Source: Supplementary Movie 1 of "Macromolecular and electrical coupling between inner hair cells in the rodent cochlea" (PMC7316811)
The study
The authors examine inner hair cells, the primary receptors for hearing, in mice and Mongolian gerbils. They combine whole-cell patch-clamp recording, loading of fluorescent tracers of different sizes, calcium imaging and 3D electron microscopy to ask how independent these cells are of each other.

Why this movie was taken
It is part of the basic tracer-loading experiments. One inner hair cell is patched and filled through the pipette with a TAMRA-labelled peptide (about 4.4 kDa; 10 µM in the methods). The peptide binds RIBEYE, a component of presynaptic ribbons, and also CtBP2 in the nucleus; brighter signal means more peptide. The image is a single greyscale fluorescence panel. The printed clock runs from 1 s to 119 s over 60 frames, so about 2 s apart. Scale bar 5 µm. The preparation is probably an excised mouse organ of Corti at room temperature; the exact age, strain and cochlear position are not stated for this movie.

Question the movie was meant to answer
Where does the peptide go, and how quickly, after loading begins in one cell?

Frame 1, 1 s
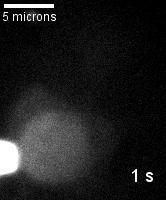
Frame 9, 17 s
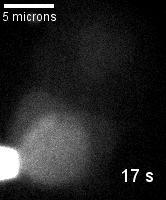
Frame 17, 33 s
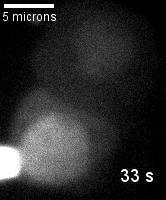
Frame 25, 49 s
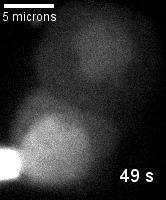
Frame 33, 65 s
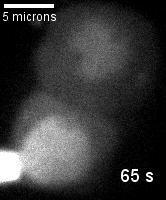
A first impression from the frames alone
A 4.4-kDa peptide fills a second cell from the start, with no lag or step. The second profile is barely detectable at 1 s, visible by 7-17 s and rises smoothly, reaching about three-quarters of the patched cell's nuclear signal and just over four-fifths of its cytosolic signal at 119 s. A thin dim line and a brightness step remain between the cytosols. The absence of a step suggests the route was open when recording began and did not form during the movie. The peptide is too large for ordinary connexin channels, so a cytoplasmic opening is likely. As a rough estimate with assumed values (about 1,500 cubic µm accessible volume, diffusion about 50 square µm/s) and the 40-50 s time constant in the notes, one hole of a few hundred nanometres radius would be enough. Binding in the neighbour or a long neck would require a larger one. These assumed values were not measured here.

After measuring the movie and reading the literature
Peptide crosses steadily between two joined hair cells
In one filmed pair, a labelled peptide put into one hearing cell flows smoothly into its neighbour with no visible step, as the source paper already reports and plots; the route was probably open before filming, but the film cannot show when or how it formed.

The film cannot show when or how the route between the cells formed: there is no puff control, blocker, sized tracer, or resistance for this pair, and the patched nucleus already has 43% of its final signal in frame 1.

What is seen, in 1 of 1 pair, is a neighbour that fills smoothly. Its nucleus stands slightly above local background at 1 s (15.9 against 7.4 and 4.2 grey levels) and rises evenly to 153, while empty areas stay dark or darken. It ends at three-quarters of the patched nucleus. The cytosolic ratio depends on the region chosen (0.71-1.5); beside the border it is about 0.85-0.9, and a thin dim seam persists.

Filling follows the concentration difference, with a time constant of 51-81 s across nuclei, whole profiles and far cytosol. There is no abrupt step. The rate drifts up mildly. 'No lag' is weaker than first claimed: short lags fit slightly better in some models, and allowing for correlated residuals only delays beyond about 10-20 s are excluded.

Outside uptake and scattered light do not account for a separate nucleus brightening against falling backgrounds. Gap junctions are countered by antibody passage and ineffective blockers in the source, not by this film. That the connection predates patching is inference, supported by the authors' gentler preparations and long recordings.

This is the paper's own result. Supplementary Fig. 1c, Pair 1, is the same recording by appearance, and panel c' plots both cells; my neighbour trace follows the eye-read curve (r=0.9999). That plot apparently retains an offset, so its early ratio looks too high.

A small quantitative question remains. Current and diffusion share the same geometry, and for assumed volume and diffusion values this exchange often implies a junction of 1.5-6 MOhm, below the 12-75 MOhm of three paired recordings (rescaled with). Yet at favourable values the ranges touch. Coupling also varies: one of three gerbil examples stays very unequal at 1200 s, and this neighbour rises most of the four published pairs. One 3.7-MOhm bridge in the authors' own EM list would suffice. I give the mismatch 20%, and the core finding no novelty.

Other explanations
1. Uptake of spilled peptide: about 2%. Backgrounds fall while the neighbour rises; glucose-tracer cell C0 loads without spreading. Not tested by puff.
2. Scattered light as main cause: under 5%; real for early near-border pixels. The neighbour shows its own outlined nucleus, nuclear/cytosol ratio about 1.6.
3. Gap junctions: about 2%, on source evidence only.
4. Opening made by patching, at break-in or within the undetectable lag: about 10%. Against: enlarged capacitance with minimal cleaning and perforated patch, coupling in temporal bone. This film does not separate it.
5. Pipette-pressure flow assisting diffusion: 10-15% as a contributor; against, similar rates after pipette withdrawal in one other chain (eye-read).

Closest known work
Nearest: PMC7316811 (opened; source). Same recording, plot and interpretation. Left as new: only a fitted exchange rate and a rough comparison with electrical resistance.
PMC4711667 (opened in passages): virus-protein cell fusion with aqueous dye spread and electrical pore measurement in three pairs; same logic, different cells, small pores.
PMC3759747 and PMC6997949: search results only, not opened. No independent report of inner hair cell coupling found.

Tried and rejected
Single exponentials per compartment: time constants ill-defined (155 to over 500 s). Early/late ratio image for an entry point: dominated by patched-cell glow. Patched left cytosol: drifts. Near-border cytosol fit with constant scale and linear-k version: failed. Strict rejection of lags of 11 s or more: withdrawn after autocorrelation check. Movie 2 for rate: a z-stack with saturated centre; cell 4 dimmer than more distant cell 5 in low planes, not pursued.

